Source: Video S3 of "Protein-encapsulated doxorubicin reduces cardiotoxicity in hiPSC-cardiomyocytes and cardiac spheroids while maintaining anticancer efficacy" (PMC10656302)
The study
The authors compare standard unformulated doxorubicin (UF DOX, a chemotherapy drug with known heart side effects) with SPEDOX-6, in which several doxorubicin molecules are enclosed without covalent bonds in one human serum albumin protein. They test both on cancer cells and on heart cell types made from human induced pluripotent stem cells (hiPSCs).

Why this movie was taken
It is part of the contractility tests on 3D cardiac spheroids, self-aggregated from 20,000 hiPSC-derived cardiomyocytes, endothelial cells and cardiac fibroblasts (8:1:1) and treated from 14 days after aggregation. Greyscale transmitted-light video, no fluorescent marker. Clips appear to play one after another, each with a printed label: the first is DMSO (vehicle control) 72 hr, the last SPEDOX-6 5 µM UF DOX equivalent 72 hr; a UF DOX clip is expected between them but was not checked. Labels give treatment time, not a running clock. The methods state 15 frames per second for 10–20 s per region, and 10× or 20× for spheroids; playback speed and scale are not given.

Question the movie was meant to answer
How do the spheroids move and contract after each treatment, and does this differ between treatments?

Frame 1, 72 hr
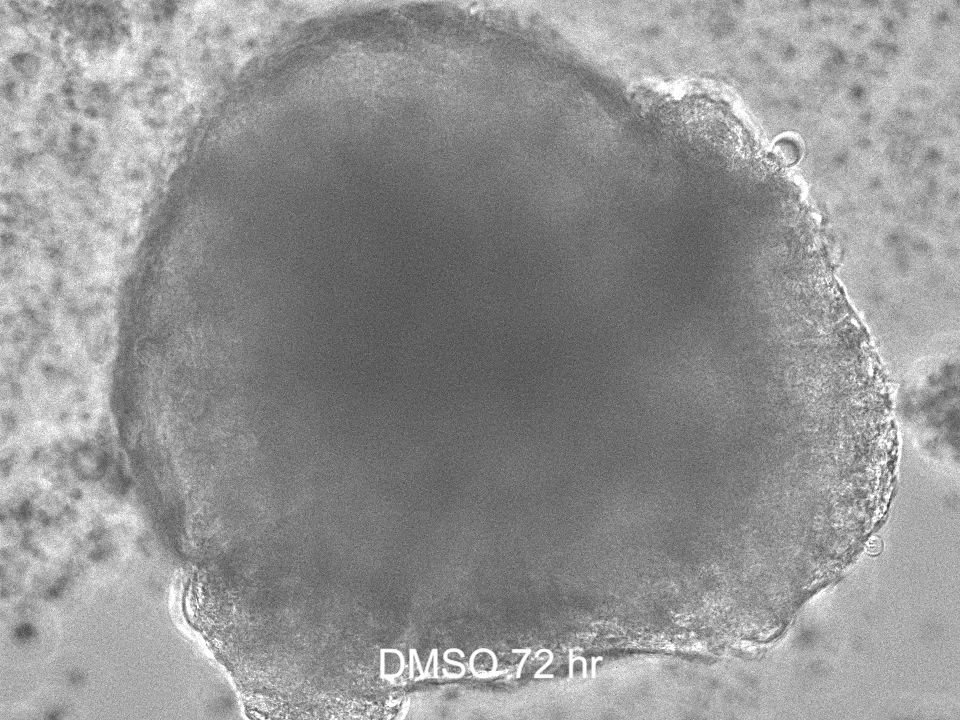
This is a miniature heart tissue: hiPSC-derived cardiomyocytes, endothelial cells and fibroblasts, seeded 8:1:1, that have gathered themselves into one cohesive spheroid. In such tissues, pacemaker-like cardiomyocytes fire spontaneously, gap junctions carry the action potential from cell to cell, and each one triggers calcium entry and release that makes sarcomeres shorten. Fibroblasts and the matrix they lay down help transmit that force, so a healthy spheroid twitches as a unit. Doxorubicin is known to poison topoisomerase II, damage mitochondria and disturb calcium handling, so a weakened, irregular or lost beat would report cardiac injury. The experiment asks whether enclosing the drug in albumin spares the beat.

Here the vehicle-treated spheroid, 72 hr into DMSO, sets that baseline. Its cells remain packed into a continuous mass with a largely smooth, well-defined border, and smaller lobes bulge from it, perhaps from uneven aggregation or fusion of clusters. The dark interior mostly reflects tissue too thick for light to cross, so it is not evidence of a dead core. The few round bodies at the edge may be shed or blebbing cells, but the tissue shows no widespread break-up. A single frame cannot show whether it is contracting; displacement of the border and lobes will.

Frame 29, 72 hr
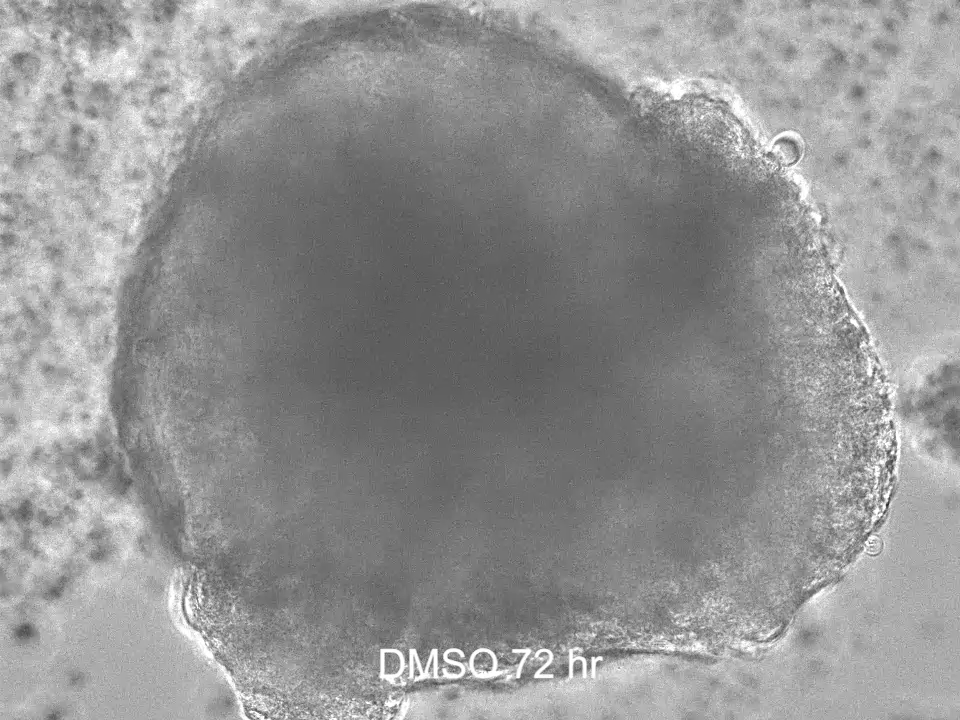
The vehicle-treated spheroid holds its shape over this short stretch, and no clear beat can be read from it. The outer margin, the small side lobe and the round bodies attached to the edge stay essentially in place, with no sustained inward pull followed by relaxation. Shading in the thick interior shifts faintly by the last frame, which might be slight tissue movement, but image noise and compression could do the same.

This does not show that the cardiomyocytes are silent. They may be in the diastolic pause between spontaneous action potentials, when calcium has been pumped back into the sarcoplasmic reticulum and the sarcomeres are relaxed. A small twitch could also fall between the sampled frames, or be directed along the optical axis and barely move the outline. The stable margin does show the tissue remaining cohesive, but the control's beat still has to be established before drug effects can be judged.

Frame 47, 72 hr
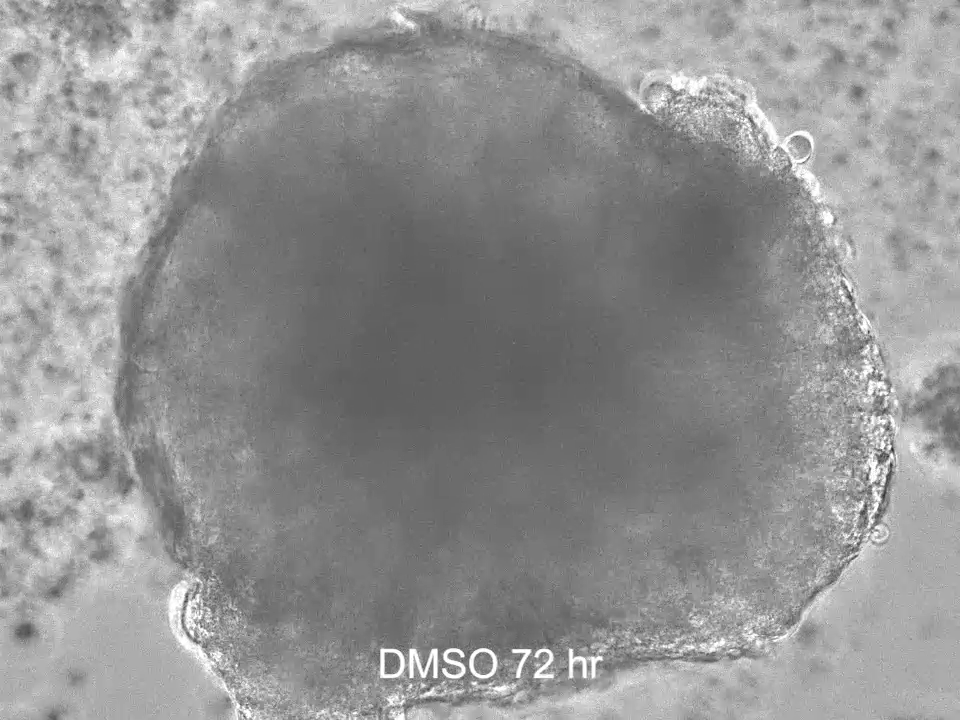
The vehicle-treated spheroid beats, which supports reading the earlier stillness as a diastolic pause. Its upper margin pulls inward and the flank beside the side lobe shortens and buckles into folds, while the loose debris around the tissue stays put, so this is contraction rather than stage drift. The side lobe with its round body is pushed outward by about 2% of the spheroid's width, and the lower lobe by nearly as much, probably because the contracting mass keeps its volume and must expand somewhere.

Most of the shortening is complete by the first sampled moment and then deepens a little. The regions do not let go together: the flank passes its deepest fold early and eases steadily outward, and by the end it is close to its resting position while the upper margin is still drawn in and the lobes still stand out. A fast onset across distant margins suggests that cardiomyocytes are electrically coupled and release calcium nearly together. The slower return fits calcium being pumped back into the sarcoplasmic reticulum and crossbridges detaching, although calcium is not imaged here. One beat gives neither rate nor regularity.

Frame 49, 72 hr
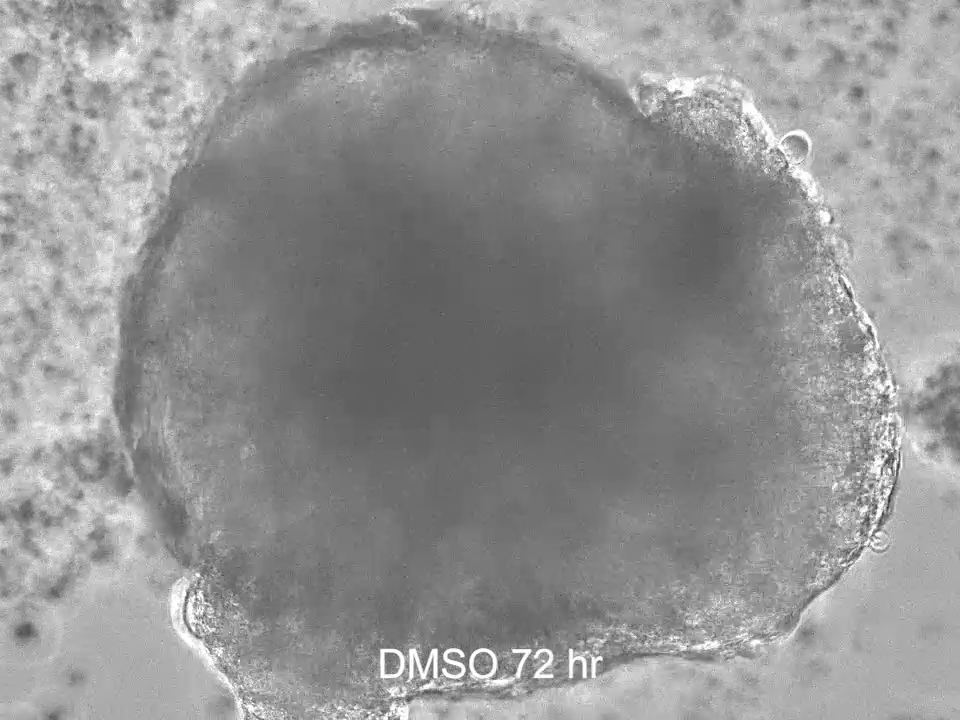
The vehicle-treated spheroid is relaxing as a whole, about a third of the way back to rest by the end of this short interval. The upper margin, previously still drawn in, now moves back outward, while the flank below the side lobe, which had already eased, smooths and reaches its resting line. The side lobe and its round body shift back toward the main mass, and the lower lobe retracts by a similar amount, which supports the idea that both were displaced passively by the beat. The loose debris stays in place.

Relaxation on opposite sides of the tissue suggests that most of its cardiomyocytes are now leaving systole together, with the flank ahead of the rest. SERCA probably returns calcium to the sarcoplasmic reticulum and Na⁺/Ca²⁺ exchange removes more, so crossbridges detach and stretched matrix and compressed cells recoil. The control can therefore contract and begin to re-lengthen, the cycle against which drug effects should be judged. A second beat is still needed to measure rhythm.

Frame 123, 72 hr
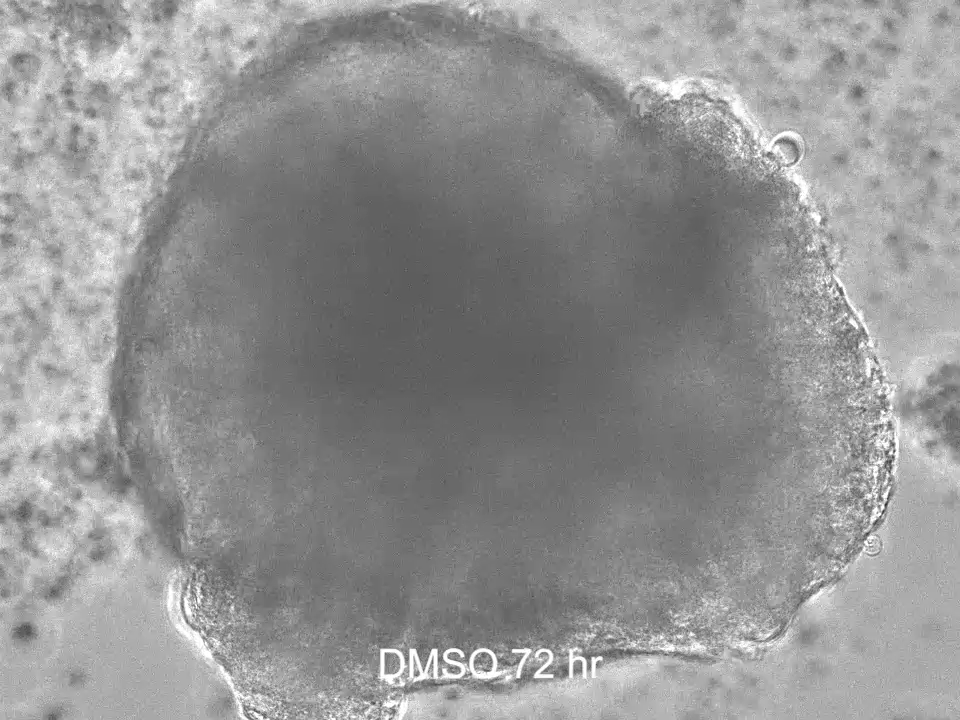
The vehicle-treated spheroid makes most of its mechanical recovery early in this interval and then rests, with no second beat visible until perhaps a first slight inward shift of the flank at the very end. Its upper and opposite margins settle outward, while the side lobe and both attached round bodies move back toward the main mass. The flank below the side lobe briefly bulges beyond its resting line and then returns, so that bulge is a transient displacement as the rest of the mass re-lengthens. The loose debris stays put, so the tissue itself is shifting and reshaping.

The return slows as it goes, quick at first and then creeping, as expected when crossbridge detachment gives way to passive recoil of matrix and neighbouring cells. The long stillness that follows fits diastole: sarcomeres relaxed, cytosolic calcium low, and pacemaker-like cardiomyocytes probably depolarising slowly toward their next threshold. The pause lasts about three to four times as long as the contraction, suggesting a slow spontaneous rhythm. Such quiet phases occur in the control, so a short still stretch after drug treatment would not by itself show toxicity.

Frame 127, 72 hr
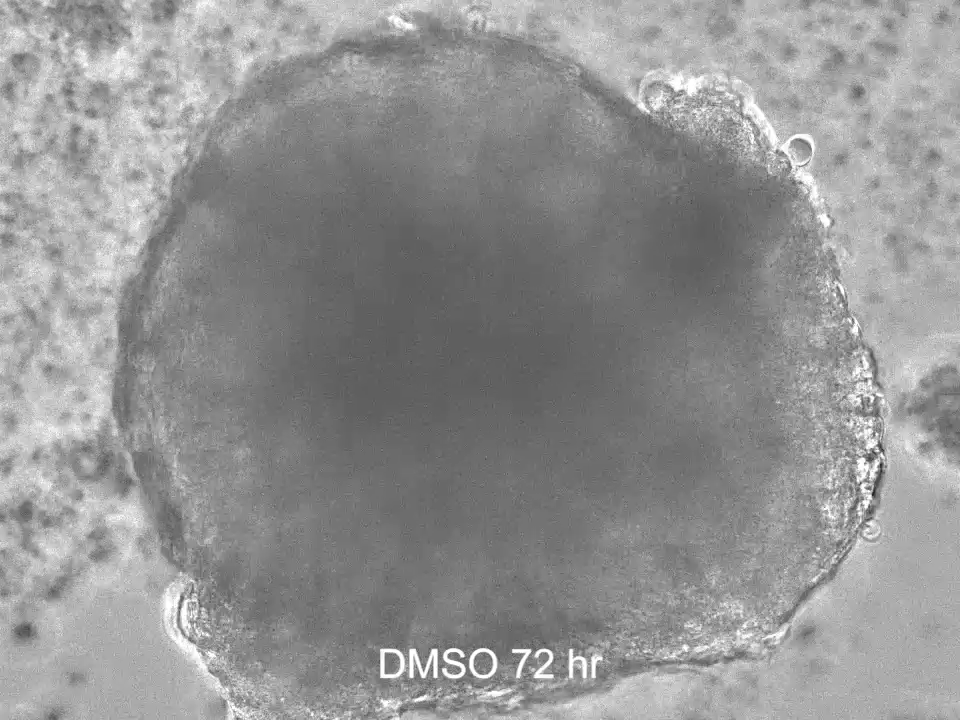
The vehicle-treated spheroid fires a second beat, so the long stillness before it was a diastolic pause in a repeating rhythm. This time the upstroke is caught partway, and the flank below the side lobe leads: it has nearly finished drawing in at the intermediate frame, when the upper margin is a little over halfway and the side and lower lobes have made only about a third of their outward travel. All then go further as the upper margin draws in, the flank wrinkles into folds and the lobe with its round body is pushed outward.

The lead could mean that excitation starts near the flank and spreads through gap junctions, or that the flank meets less mechanical resistance and the lobes move late because they are pushed by the rest. Transmitted light cannot separate these. All regions start within a small fraction of the beat, which still fits well-coupled tissue. The deformation resembles the first beat, suggesting stable mechanics and perhaps the same pacemaker region. Part of the lower margin bulges outward as the top shortens, since tissue keeps nearly constant volume and must expand somewhere. The control thus beats repeatedly and as a coordinated unit, but two beats cannot establish regularity.

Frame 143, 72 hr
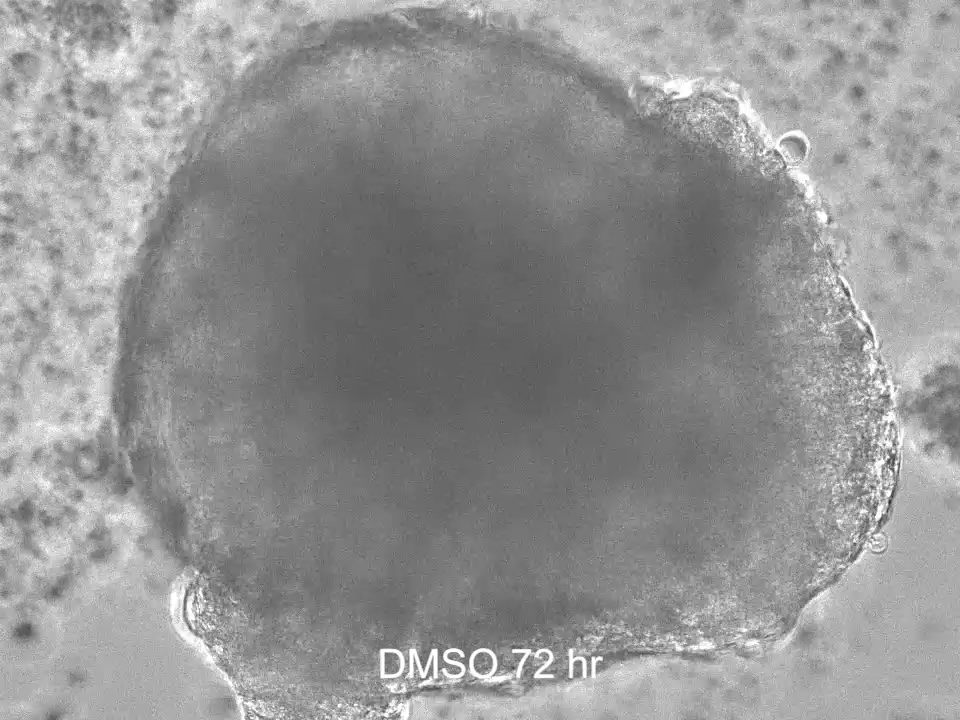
The vehicle-treated spheroid holds its second contraction and then relaxes, with the flank letting go well before the rest. While the upper margin stays drawn in and the lobes stay pushed out, the flank is already easing steadily outward and its folds smooth; it is almost back to its resting line before the upper margin has moved much. The upper margin then springs outward quickly and the side lobe and its round body move back toward the main mass.

A sustained hold fits a long action-potential plateau and slow calcium removal; immature hiPSC-cardiomyocytes are known for sparse T-tubules and low SERCA activity. Once enough calcium is cleared, crossbridge detachment and elastic recoil probably speed the return. The flank led in the first beat too, so this order seems reproducible, perhaps from regional differences in repolarisation, muscle strength or stiffness. The flank also shortened first in this beat, so an earlier start may explain part of its earlier release. The lower lobe draws back in as the top extends, supporting volume redistribution. The control thus repeats both shortening and relaxation.

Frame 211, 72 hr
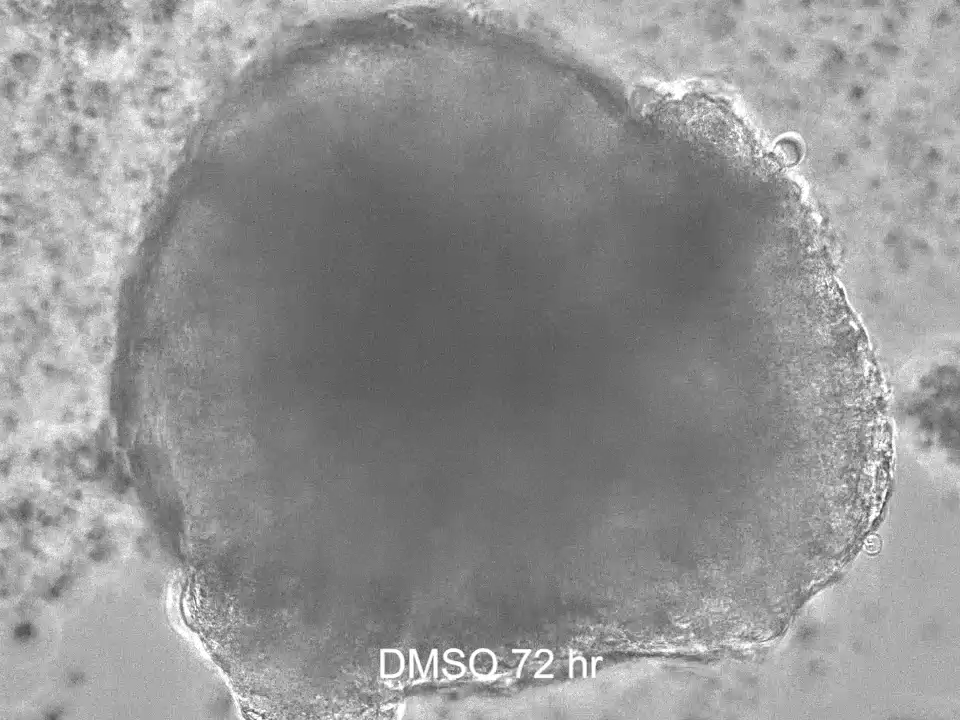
The vehicle-treated spheroid completes its second recovery early in this interval, enters another long diastolic rest, and begins a third beat at the very end. The side lobe, its round body and the round body on the flank settle back toward the main mass while the opposite margin moves slightly outward. These structures then stay nearly still, repeating the sequence after the first beat, so elastic recoil seems to return the tissue to much the same relaxed shape each time.

During the stillness, calcium has probably fallen below the level needed for crossbridge cycling, while pacemaker-like cardiomyocytes drift toward threshold. The two pauses are similar in length, which favours a slow, fairly repeatable rhythm, and no small twitch interrupts either.

At the last moment the flank lies clearly farther in and the notch beside the side lobe looks sharper; the upper margin has also begun to draw in and the lobe to move out, each by a smaller part of its full travel. Several regions moving together in the pattern of the earlier beats identify the first shortening of a new contraction, again with the flank ahead.

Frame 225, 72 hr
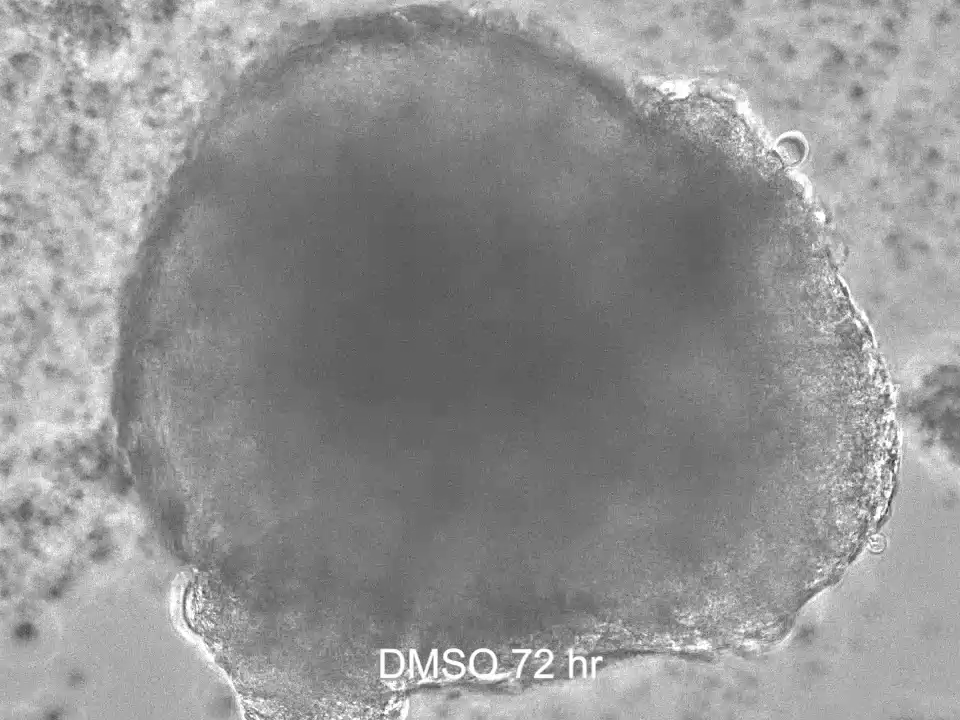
The vehicle-treated spheroid carries through most of its third beat. The upper margin draws in, the flank folds and the side lobe with its round body is pushed outward, while part of the lower margin bulges and the loose debris stays put. Because the flank moved first here as in the second beat, excitation may start nearer to it, or its cells may simply deform more easily.

The deformation peaks soon after onset and reaches much the same size as before. Flank folds then soften and the lobe starts back while the upper margin stays drawn in, before the top re-extends and the flank slightly overshoots its resting line, as in previous relaxations. This sequence again fits sustained calcium elevation followed by clearance, crossbridge detachment and recoil. The contracted phase is shorter than in the first two beats, but it ends in one abrupt step, so uneven frame timing could account for part of that.

Three similar beats separated by long rests strengthen the control baseline: slow, coordinated contraction with nearly complete re-lengthening. The successive onsets lie about 95 and 87 movie frames apart, a roughly steady rhythm with the second gap slightly shorter.

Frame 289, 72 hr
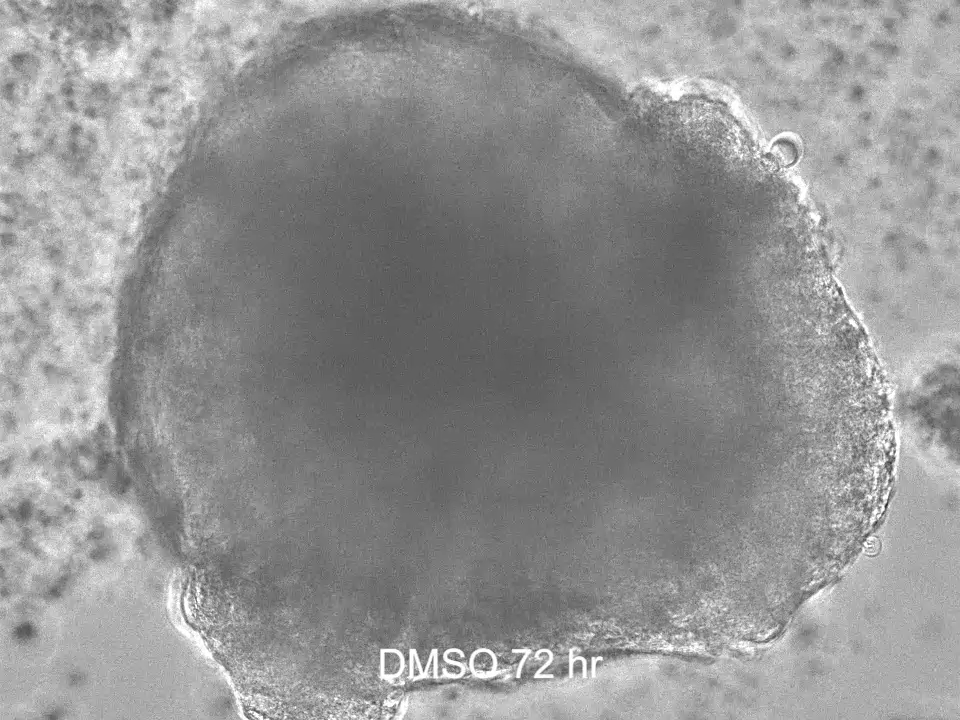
The vehicle-treated spheroid finishes its third recovery within the first part of this interval, then rests with no fourth beat visible. The side lobe, the flank and both attached round bodies move back toward the main mass, while the opposite margin and the lower lobe beneath it shift the same way, against stationary debris. Because both sides move in one direction, this last step looks more like the whole tissue sliding back than further lengthening. Weak adhesion to the dish or neighbouring material may tether it and pull it back elastically once crossbridges let go.

The flank and side lobe then hold nearly the same position for the rest of the interval, without folding or drawing in of the upper margin. The control has therefore entered a quiet phase after each of its three beats, with no sign of added twitches, which favours one dominant pacemaker region firing slowly. Brief events between samples could still be missed.

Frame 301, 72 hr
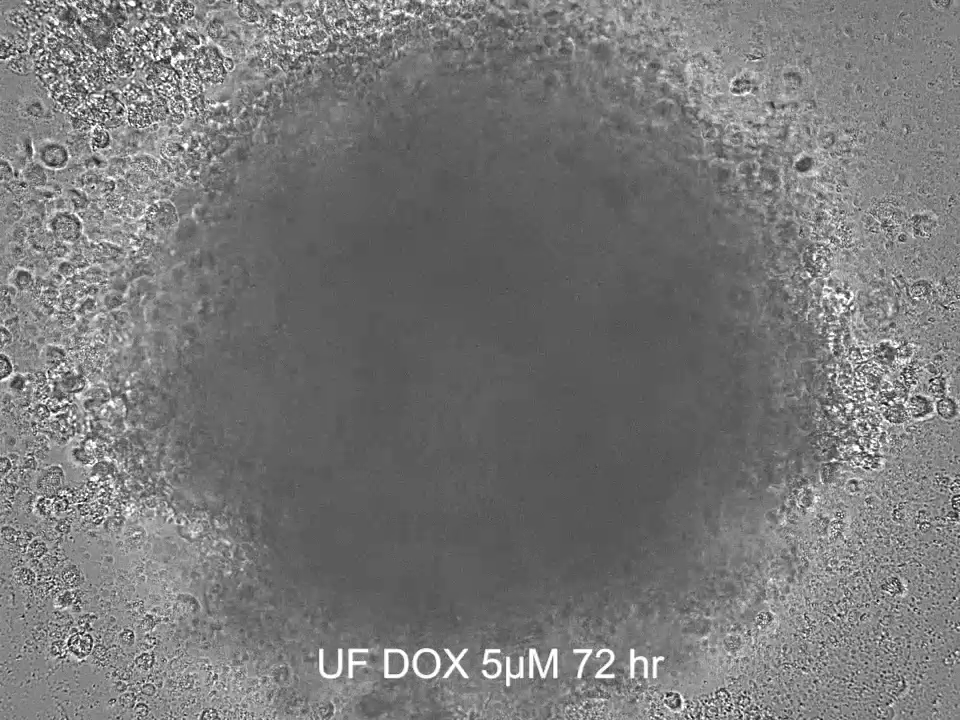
The vehicle-treated spheroid starts a fourth beat and is still contracted when its clip ends: the flank folds first, the upper margin draws in and the side lobe stands out, as in earlier beats. Its onset follows the third by about 80 movie frames, after gaps of about 95 and 87, so the control keeps contracting as one coordinated tissue at a roughly steady rhythm that quickens slightly.

A different spheroid, after 72 hr in 5 µM unformulated doxorubicin, is breaking down at its surface. Its boundary is a loose fringe of individually visible, rounded cells, with granular clumps and fine debris spread around it, where the control has a smooth border. Doxorubicin probably drove this through topoisomerase II-linked DNA damage and mitochondrial injury, with dying cells blebbing, fragmenting and releasing their junctions and matrix contacts. Transmitted light cannot separate apoptosis from necrosis, or show which of the three cell types are lost. The opaque core again mainly reflects thickness, so surviving cardiomyocytes there remain possible.

Losing cell contacts should weaken both electrical coupling and force transmission, but one frame cannot show whether this tissue still beats.

